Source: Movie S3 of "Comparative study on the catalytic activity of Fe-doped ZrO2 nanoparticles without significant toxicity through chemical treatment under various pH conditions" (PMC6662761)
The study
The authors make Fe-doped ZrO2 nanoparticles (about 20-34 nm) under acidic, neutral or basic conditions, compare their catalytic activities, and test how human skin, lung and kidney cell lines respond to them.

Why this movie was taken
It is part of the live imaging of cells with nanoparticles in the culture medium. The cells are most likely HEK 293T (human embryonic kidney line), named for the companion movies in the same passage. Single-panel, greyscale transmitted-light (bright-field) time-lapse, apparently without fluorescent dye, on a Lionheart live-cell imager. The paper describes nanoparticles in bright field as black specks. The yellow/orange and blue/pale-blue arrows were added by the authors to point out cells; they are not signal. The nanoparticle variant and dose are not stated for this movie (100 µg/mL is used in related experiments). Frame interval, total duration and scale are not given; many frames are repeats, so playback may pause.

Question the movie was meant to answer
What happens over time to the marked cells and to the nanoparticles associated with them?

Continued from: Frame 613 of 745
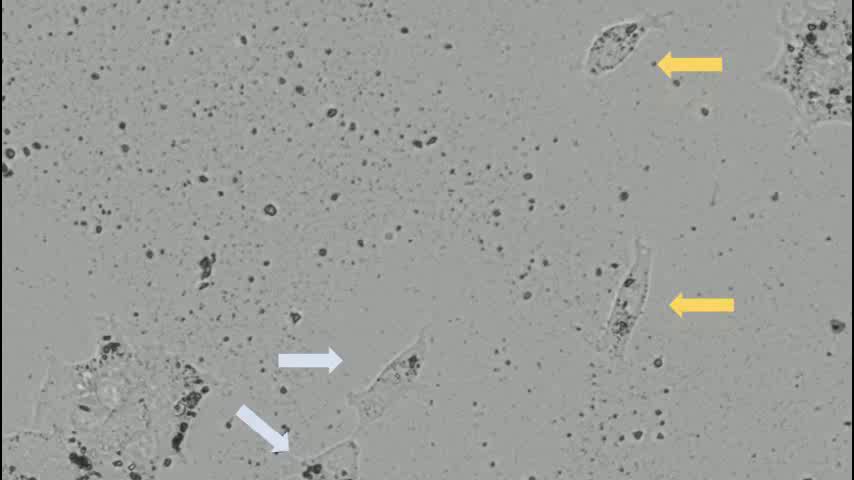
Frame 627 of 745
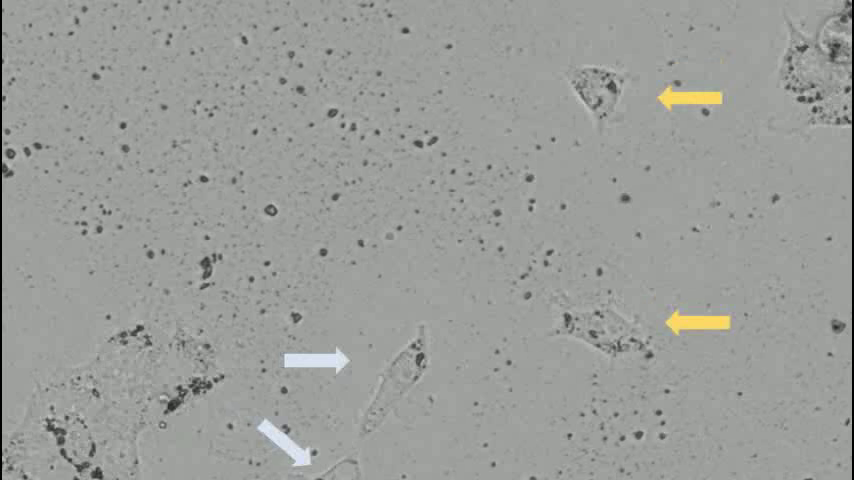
The upper sisters keep repolarising as independent, attached cells. One has changed from an oval into a triangle and moved toward the region between them, while the other has drawn in its spindle ends and spread sideways as a broad, angular cell, probably by shifting Rac-driven protrusion and RhoA-driven retraction to new sides. Still no thread joins them. The filament on the dish has broken up into a few specks, as loose debris would.

Both cells keep their loads. The broadened cell now carries a clump at one tip close to where a free one lay, which suggests attachment, but a new speck lies near its former upper end, so some release is possible.

The upper of the lower sisters has narrowed, with clumps at one tip and a pale oval, probably its nucleus. Its partner has mostly left the field, and their link is no longer clear. A clump resembling one of those the partner had covered lies free near its old spot, so that one was probably not kept. In the lower neighbour group, clumps ring a pale oval, consistent with perinuclear lysosomes.

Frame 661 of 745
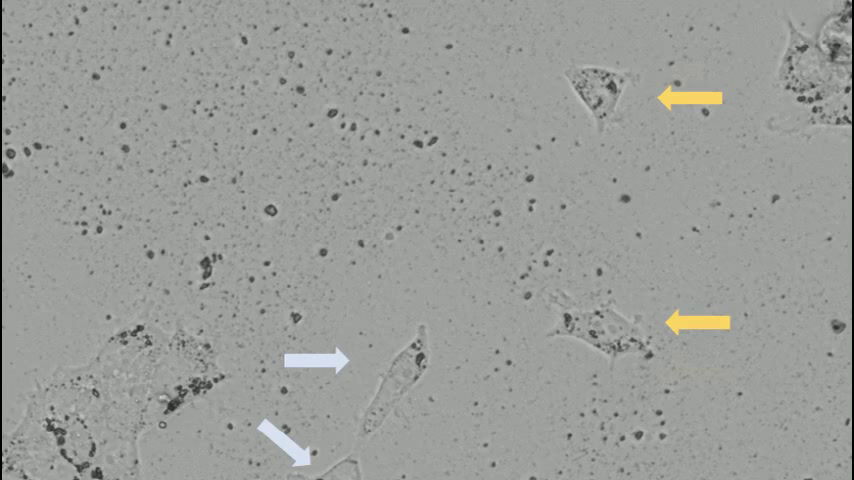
The cells did not visibly change over this interval. All the daughters, their clumps and the specks on the dish hold their places, so playback is probably paused on one time point again, and the stillness says nothing about motility or health.

The picture sharpens as compression settles, which adds a little. The upper sisters still show no thread between them, so their separation remains the best reading. The broadened sister has thin, irregular margins beyond its granule-rich body, probably flat lamella or ruffles, and the clump at its tip sits right at the cell edge, where surface attachment and uptake look alike. The upper of the lower sisters tapers toward its partner, but whether they touch is unresolved.

In the upper neighbour group, clumps gather along one side of a pale, rounded area that is probably a nucleus. This resembles the perinuclear arrangement in the lower group and would suit lysosomal storage, though bright field cannot identify the compartment.

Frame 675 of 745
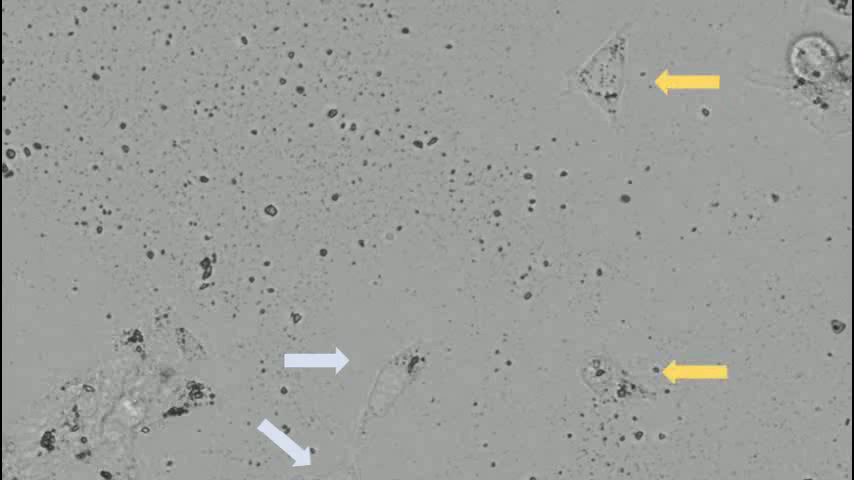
The separated upper sisters keep crawling apart while holding most of their loads, as motile interphase cells would. One has spread from a compact wedge into a broader, thinner triangle, its granules now along one margin and at a corner. The other has left its footing, moved further from its sister and contracted into a smaller, clump-rich body with a thin process. The ground it vacated is nearly bare, so most of its large clumps probably travelled with it. The one at its tip seems to be an exception: a similar clump now lies free beyond the cell's edge, close to the tip's old place, so that contact was probably a loose attachment that let go. The cell now lies among agglomerates, some of which have left their former spots, suggesting capture or dragging but not proving uptake.

In the upper neighbour group, a smooth, refractile sphere is now distinct beside retracted, clump-bearing material and thin fibres. It probably marks mitotic rounding, although detachment remains possible. The upper of the lower sisters stays attached, with clumps at one tip beside its pale probable nucleus; its partner is no longer clear. A short bright bar in the lower neighbour group might be aligned chromosomes, but its former ring of clumps has dispersed and daughters are needed to test that. The single blend hides speed and order.

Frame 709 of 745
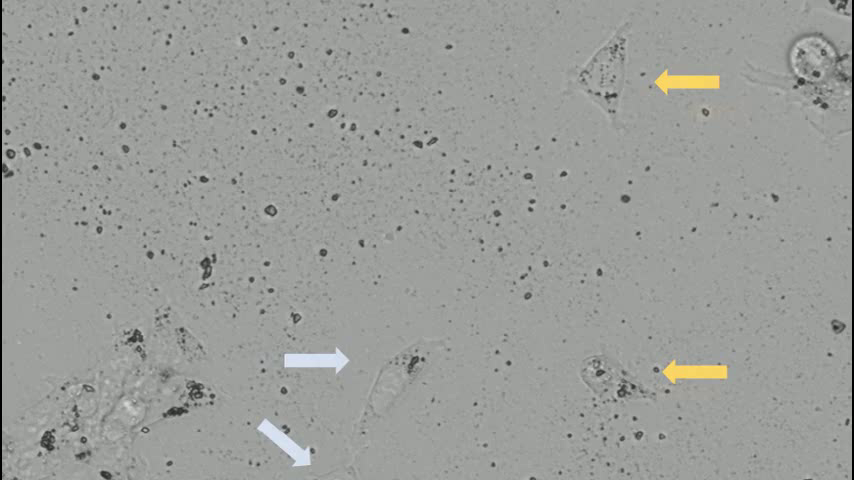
The cells did not visibly change over this interval. All the daughters, their clumps and the specks on the dish hold their places, so playback is probably paused on one time point again, and the stillness says nothing about motility or health.

As compression settles, two details become clearer. The round cell in the upper neighbour group sits beside a fan of thin fibres that reaches back over the dish. In other adherent cells, retraction fibres keep a rounded mitotic cell tethered to its old footprint, so this modestly favours mitotic rounding over detachment. However, the fibres could belong to the spread material beside it, and no chromosome plate is visible. Dark granules lie within its outline, inside it or on its surface.

The upper of the lower sisters extends a thin tail toward a faint cell margin at the field's edge, so its partner, which I called unclear, is probably still there and perhaps in contact. The bright bar in the lower neighbour group remains untested.

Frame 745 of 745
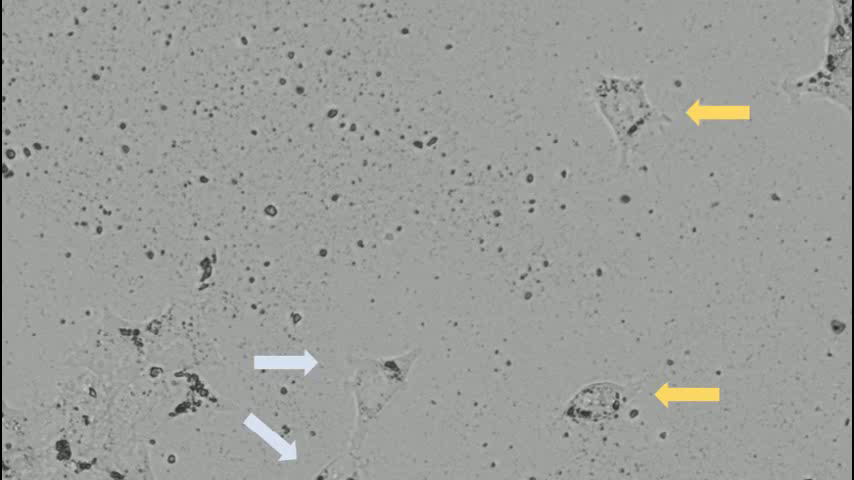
The daughters end the movie attached, reshaping and still loaded. One upper sister has turned from a triangle into a four-cornered cell with short processes, its granules redistributed along one margin and a chain of clumps along another. The other has rounded into a smooth oval with clumps around its periphery. One agglomerate beside it has left its spot while a neighbouring one stayed, suggesting capture or dragging rather than proven uptake. No thread joins them.

The upper of the lower sisters has broadened into a thin triangle, keeping its clump at one corner, and its tail now reaches the margin of its partner, whose clumps are again visible at the field's edge. These sisters are therefore still in contact, whether through a surviving bridge or a renewed touch.

The sphere in the upper neighbour group is gone, leaving spread, clump-bearing cell material; re-spreading after mitosis is plausible, but no daughters are identifiable. The bright bar in the lower group has also vanished, so that division stays unproven; a slight focus shift may hide its flattened cells. Overall, both marked cells divided and their progeny kept particles, without visible death.

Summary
These adherent cells, probably HEK 293T, live among settled agglomerates of Fe-doped ZrO2 nanoparticles, and both marked cells already carry dark clumps at frame 1. The movie shows only 16 time points, held and faded into one another, so real time and rates are hidden. By frame 73 both cells had reshaped with their clumps. By frame 99 they had rounded, and by frame 147 each was replaced by two daughters, so the loaded cells completed at least furrowing. By frame 195 all four daughters had re-spread, as expected when integrin adhesions and actin protrusion recover after mitosis. They then crawled apart, repeatedly extending and retracting processes, probably through shifting protrusion and actomyosin contraction. A thin link between the upper sisters lasted to about frame 565 and was gone by frame 579. The lower sisters were linked by a thread or process at most time points, including the last. Clumps travelled with every daughter through frame 745, and some agglomerates near crawling cells left the dish. No marked cell visibly died.

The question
The movie answers this partly. The fate of the cells is clear: both marked cells round up (frame 99), divide (147), re-spread (195) and yield motile, attached daughters followed to the end (435, 613, 745), one of them only intermittently because it lies at the field's edge. The particles are also clearly retained: dark clumps persist through division, appear in daughters of both pairs and move with them while distant agglomerates stay put. Contact does not always mean capture, since some clumps were dragged and left on the dish (99, 147) or apparently touched and let go (627, 675). Uptake is not proven, because bright field cannot separate internal from surface particles. Equal sharing and long-term health cannot be judged, and without an untreated control neither can any effect on division or motility.

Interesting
1. Crawling daughters may clear the dish. Around one upper sister's final position, the larger free agglomerates fall from about 15 at frame 613 to 8 at frame 745, while distant ones do not decline. In companion Movie S2 the ground a loaded cell crosses loses most of its specks, while ground it never reaches keeps them. Gathering by the cell is likely, uptake less certain. Test with fluorescent particles, confocal z-stacks, and inhibitors of actin or macropinocytosis.

2. Sisters stay linked by thin threads long after re-spreading (frames 387, 435, 565). This could be delayed abscission, which high bridge tension is known to trigger (PMC8699595), or retraction fibres or renewed contact; my confidence in any one is low. Test with tubulin and CEP55 or CHMP4B reporters, timing abscission with and without particles.

3. Cargo passes to daughters, which may then reload from the dish. Division would dilute the load per cell while crawling restores it. Inheritance is well supported, but reloading is tentative. Load might also matter for division itself: in companion Movie S1 a much more heavily loaded cell rounds and then re-spreads apparently as one cell, though a single case proves nothing. Test by pulse-labelling particles, washing away free ones, and comparing load with division outcome and between sisters, with LAMP1 marking lysosomes and electron microscopy confirming internalisation.

